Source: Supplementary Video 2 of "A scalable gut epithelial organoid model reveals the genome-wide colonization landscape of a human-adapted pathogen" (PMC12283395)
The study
The authors infect human gut organoids grown in suspension with Shigella flexneri and use transposon mutant libraries, sequencing and statistical modelling to find which bacterial genes matter for colonizing the epithelium.

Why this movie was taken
It is part of the basic description of the infection model. A living basal-out enteroid from human jejunum (basal surface of the epithelium facing the medium, lumen enclosed inside) was infected with wild-type Shigella M90T at MOI 40. The bacteria carry a constitutive mCherry reporter (red); the enteroid is seen in transmitted light (DIC, grey). Single panel. White arrowheads were added by the authors. Extracellular bacteria are killed with gentamicin in the standard infection protocol. Imaging began about 2-2.5 h after infection. The printed clock runs from 00:00 to 01:00 over 31 frames, probably h:min (about 2 min per frame); its unit is not printed, and the methods state a 5 min interval, so the interval is unsure. Scale bar 15 µm.

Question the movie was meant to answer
Where are the bacteria in the enteroid, and do their position, number or grouping change over time?

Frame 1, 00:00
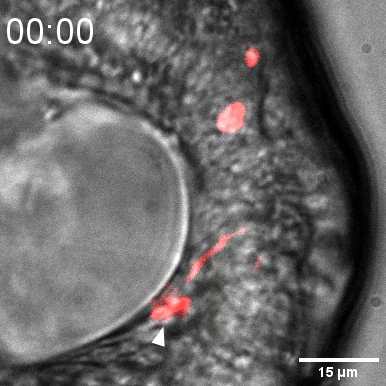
This is the wall of a human jejunal enteroid, a single epithelial sheet whose basal surface faces the medium and whose apical surface lines the enclosed lumen, the smooth rounded cavity. In an intact gut, the apical brush border and tight junctions largely keep *Shigella* out. In other epithelial models the bacterium enters best from the basolateral side: its type III secretion system injects effectors that drive uptake, it breaks out of the vacuole and divides in the cytosol, and IcsA at one pole recruits host actin to push it through the cell and into neighbours. The basal-out geometry offers that favourable surface directly, so the movie asks where bacteria settle, and whether they multiply or spread.

About 2 h into infection, mCherry-bearing bacteria already lie deep in the wall, away from the basal edge. The marked group, about 7 µm across, abuts the lumen, so it lies at or near the apical pole. Nearby, a 15 µm streak is far too long for one rod and is probably a file of bacteria or a filamentous cell, while a 3 µm sliver fits a single bacterium. Two compact, rounded foci further along could be tightly packed microcolonies, perhaps still vacuole-bound. No membrane marker shows cell borders, and one frame cannot reveal replication or motility.

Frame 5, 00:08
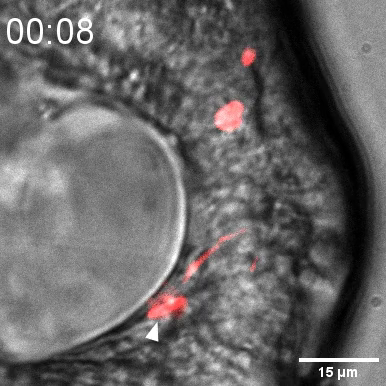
The bacteria hold their places in the epithelium. Every group keeps its position relative to the lumen and to the other groups, and the shift of roughly half a micrometre is shared with the lumen edge, so the whole enteroid moved. In other cell types, *Shigella* on an actin tail travels several micrometres per minute and would cross a cell within this interval if the clock is h:min. None does so here, so sustained actin-driven movement is unlikely in these groups, although brief excursions between frames or out of the plane could be missed.

The marked group stays against the apical side without shedding a rod. The long streak also keeps its length and curve, which weakens the idea of bacteria moving in file. A filamentous cell or bacteria wedged in a narrow space, perhaps between cells, fits better. Its middle thins slightly, possibly through a focus change. Eight minutes is too short to judge replication: in HT-29 colon cells, one tracked cytosolic *Shigella* divided at 22 min and again at 48 min of imaging (PMC5574711).

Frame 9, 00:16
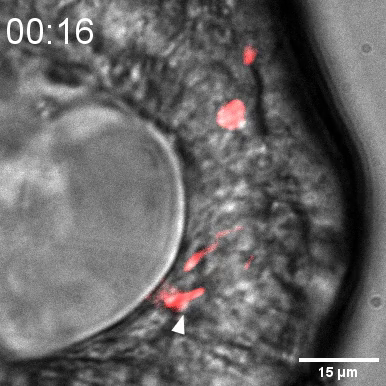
The marked *Shigella* group is now rearranging and extending into the epithelium. Over 8 min its leading end advances about 3 µm away from the lumen and narrows into a rod-like projection, while the dense part of the group withdraws from the apical side, leaving weak, diffuse mCherry. The nearby streak and sliver shift about 1 µm the opposite way, so tissue drift alone does not explain the advance. If the clock is h:min, this is roughly 0.4 µm/min, slow for free actin-tail motility. Bacteria pushing through crowded cytoplasm, growth along the rod axis or reshaping of the host cell could each contribute; a rod tilting into the focal plane is also possible. The weak signal could be out-of-focus bacteria or released mCherry.

The streak gathers into a thicker end near the lumen and a thin, kinked tail, making one stiff filamentous cell less likely than I suggested. Material squeezed within or between cells fits better. The two rounded foci remain in place, so the rearrangement is local.

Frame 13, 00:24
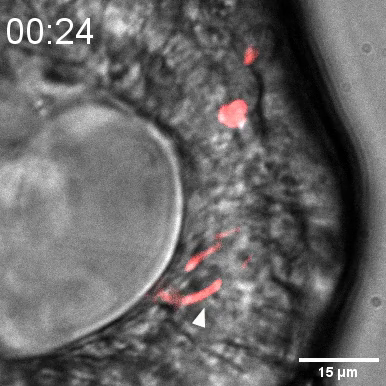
The marked *Shigella* group now travels through the epithelium in steps, away from the lumen toward the basal side. Its leading end gains about 1 µm, pauses, then advances roughly 2.5 µm between the last two time points (just over 1 µm/min if the clock is h:min). The rear of the dense body shifts the same way, leaving only faint, grainy mCherry near the apical side. The body is displaced, so growth, which I listed earlier, cannot explain this jump. Neighbouring groups barely move, so tissue drift does not explain it either. Stop-and-go motion is compatible with IcsA-driven actin assembly working against crowded cytoplasm, but actin is unlabelled, and pushing by the host cell or a focus change could contribute.

The body is about 8 µm long and smoothly curved, probably several rods end to end or one elongated cell. The faint remnant may be bacteria left behind out of focus. The nearby streak now appears split at its kink, favouring separate bodies over one filament. Both rounded foci stay in place.

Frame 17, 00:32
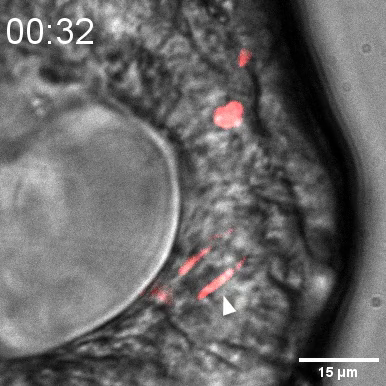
The marked *Shigella* body breaks away from the apical remnant and moves another 3 µm or so toward the basal side, in two steps of roughly 1.5 µm separated by near-pauses. The gap behind it widens, while the remnant stays by the lumen as a small core with a faint halo, which supports bacteria left behind. The body keeps its length of about 7.5-8 µm as it straightens, so it moves as a unit: an elongated cell or end-to-end rods. This translocation fits intermittent actin-driven propulsion better than growth, though host forces remain possible.

The apparent new thin tip is probably the sliver that was already there. It moved only with the tissue, and the body advanced to meet or overlap it, so the extra length is not division or growth. Contact is unproven in one optical plane.

The neighbouring streak lies nearly parallel, so the columnar host cell's apical-basal axis probably guides both. Its distal piece dims, perhaps leaving focus. The rounded foci neither disperse nor clearly enlarge.

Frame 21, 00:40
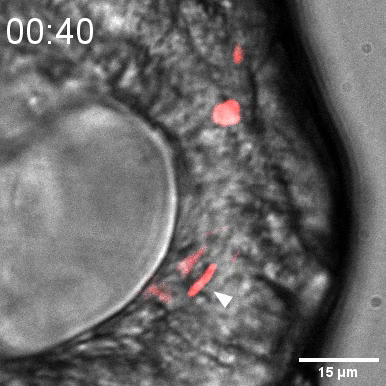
The marked *Shigella* body reverses, so its basal-ward progress was not a one-way run. In the first 2 min it backs about 2 µm toward the lumen while its neighbours barely move, then nearly stops. It later pivots by about 15° over another 2 min and holds that angle. A polar IcsA tail pushes a bacterium forward, so this retreat more probably reflects lost thrust with elastic recoil of host cytoplasm or membrane, or the host cell pushing it. Actin is unlabelled, so this is a guess.

The retreat reopens a gap to the thin sliver, confirming two separate objects. The body turns as a stiff rod about 7-8 µm long, favouring one elongated cell or firmly joined rods. Its pivot weakens my suggestion that the host cell axis guides it tightly.

The apical remnant and the lumen-side end of the streak become more diffuse, through loosening or defocus. The larger rounded focus stays compact without growing, so replication is still not evident.

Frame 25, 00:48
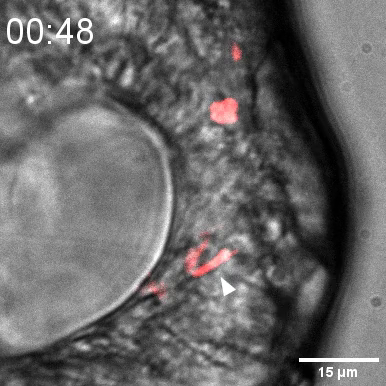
The marked *Shigella* body moves forward again, so the retreat was temporary, but it now travels mainly along the epithelial sheet rather than toward the basal surface. Relative to the host tissue its centre shifts about 3.5 µm, yet ends only about 1 µm farther from the lumen. It moves during the first 4 min, nearly pauses, then steps forward. Its front and rear both shift while its length stays near 8 µm, so this is again displacement rather than growth. The body also turns by another 15° or so: its front swings toward the basal surface while its rear comes slightly closer to the lumen, and it reaches or overlaps the thin sliver again. Intermittent actin thrust, with host structures deflecting the body, is a likely explanation, but host-cell forces could also steer it.

The neighbouring streak shifts the same way. Its lumen-side end is splayed and grainy at first, then curves to meet the body's rear, forming a V. Shared host movement or bacterial contact could explain this; one plane cannot prove a junction. The streak becomes somewhat sharper, so its earlier diffuseness may have been partly defocus.

The larger focus shows a lobed outline without enlarging, which is compatible with a packed bacterial cluster but gives no sign of replication.

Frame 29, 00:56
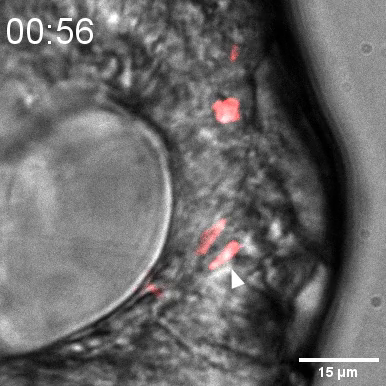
The marked *Shigella* body and the neighbouring streak both move farther from the lumen and come apart, so the V was close apposition or overlap rather than a stable junction. They hold still for the first 2 min, then advance in small steps. The body now does gain ground toward the basal side: its centre moves about 2 µm farther from the lumen. Its rear advances more than its front, and it swings back by about 10°, turning away from the basal surface again. Its shorter outline, just over 7 µm, therefore probably reflects overlap with the thin sliver or tilt out of the plane, not division.

The streak straightens into a rod-like body about 8 µm long, nearly parallel to its neighbour. Nearby host structures shift much less, so tissue drift cannot explain this. Shared movement suggests a common host force or channel, although each could have its own actin thrust.

The apical remnant stays behind. The larger focus is lobed but no bigger. The smaller focus has narrowed to a dim sliver about 3 µm long. Its mCherry has faded steadily since the start while the larger focus changed much less, so bleaching alone is unlikely; it is probably leaving the focal plane or losing mCherry, and its thin outline does not show that it was ever a single bacterium.

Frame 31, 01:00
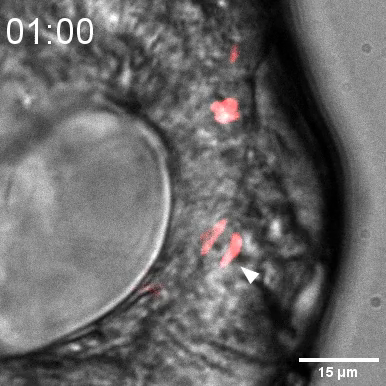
The marked *Shigella* body now mainly pivots within the epithelium, while still edging away from the lumen. Its centre shifts less than 1 µm in each 2 min step and ends about 13 µm from the lumen. In the last step it swings about 15-20° as its rear moves basal-ward and its front slips sideways. This continues its turn away from the basal surface and leaves it lying more along the epithelial sheet. The larger focus and lumen edge move only about a quarter of a micrometre, so tissue drift does not explain the swing. Thrust against an obstructed front could turn it this way, as could host-cell forces; actin is unlabelled.

The thin tip is no longer distinct, and the body's front is broader than its rear. The sliver may overlap it or have left focus, so I cannot exclude partly side-by-side rods. The neighbouring streak's rear moves about 1 µm while its front stays put, weakening the case for shared transport.

The apical remnant fades, by defocus or mCherry loss. The larger focus is more deeply lobed and about 5 µm wide, with no gain in area. Over the hour, bacteria clearly changed position and grouping, but replication and cell-to-cell spread remain undemonstrated.

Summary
The enteroid wall is one epithelial sheet, basal side to the medium and apical side to the lumen. By about 2 h of infection, mCherry-expressing *Shigella* lie deep within it. In human enteroids, *Shigella* invades well from the basolateral side but hardly at all from an intact apical side, and spreads within the epithelium with the help of IcsA, which nucleates host actin (PMC12239579).

Here the marked group stays beside the lumen until about 00:10. It then extends, and a body separates from it and travels away in steps until 00:32, leaving a remnant on the apical side. The body backs up around 00:34, moves mainly along the sheet between 00:40 and 00:48, gains ground toward the basal side again by 00:56, and pivots by 01:00. It ends roughly 13 µm from the lumen, about 40% of the way across the wall. From the centre of the starting group, its net displacement is about 15 µm, or about 18 µm relative to the shifting tissue, but only some 9 µm of this is distance gained from the lumen. A neighbouring streak reshapes, briefly meets it near 00:48, and ends almost parallel to it. Two other foci hold their place in the tissue. Intermittent actin thrust in crowded cytoplasm, with host forces contributing, probably explains the movement, but actin is unlabelled. The paper's other movie prints an h:min clock, which supports reading this one the same way; the net rate is then about 0.25-0.3 µm/min.

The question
The movie answers partly. Bacteria appear within the epithelial wall, from the apical side to mid-wall, but one plane without membrane markers cannot show whether each is inside a cell, between cells or overlapping the wall. Position clearly changes: compare the marked group at 00:00, 00:16, 00:32 and 01:00. Grouping also changes: the group separates from its remnant by 00:32, forms a V with the streak at 00:48, and separates again by 01:00. Number is unresolved. Five signal groups are distinct at both ends, but they are not the same five: a body and a faint remnant replace the first group, and the sliver is no longer separate. The in-plane mCherry area falls by about 40%, partly because the group disperses and the smaller focus fades, so it gives no sign of an increase; the display is partly saturated, so it is not a bacterial count. Individual rods cannot be counted, no clear division is seen, and cell-to-cell spread is not demonstrated. In the paper's other movie, reporter-positive *Shigella* occupy a far larger area between 3 and 9 h, although reporter induction also contributes there.

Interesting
1. Mobile and stationary bacteria coexist. The marked body travels while the larger focus stays put and becomes lobed, its outlined area shrinking by about a quarter. In HT-29 cells, a tracked cytosolic *Shigella* divided twice about 25 min apart (PMC5574711), so an hour without enlargement is notable. The focus could be vacuole-bound, caged by septins, which restrict *Shigella* proliferation in HeLa cells (PMC4931556), or changing its overlap with the focal plane. The contrast is clear; its cause is a guess. Test with vacuole, septin and actin markers, and an *icsA* mutant.

2. The marked body moves as a unit about 7.5-8 µm long for much of the movie, and reverses. It could be a filamentous cell or joined rods, with recoil or host pushing driving the reversal. Filamentous *clsA* mutants lose motility in HT-29 cells (PMC5574711), which makes a self-propelled filament less expected, though that is a mutant. I am moderately sure of its unity, less so because it looks shorter and broader at the end. Test with a septum or membrane label, fast 3D imaging and actin inhibition.

3. The basal contour and the lumen edge retreat together, by roughly 4-5.5 and 3.5-4.5 µm, so the wall stays about 30-33 µm thick, while particles in the medium stay fixed. This fits a shift or rotation of the enteroid, or lumen shrinkage, better than thinning of the wall or stage drift. A bright patch near the basal edge is clear by about 00:28-00:32 and becomes a sharply outlined pocket by 00:48. Cell swelling, detachment or death, or a new focal section, are possible; confidence is low. Test with uninfected controls, membrane and death dyes, and 3D volume measurements.

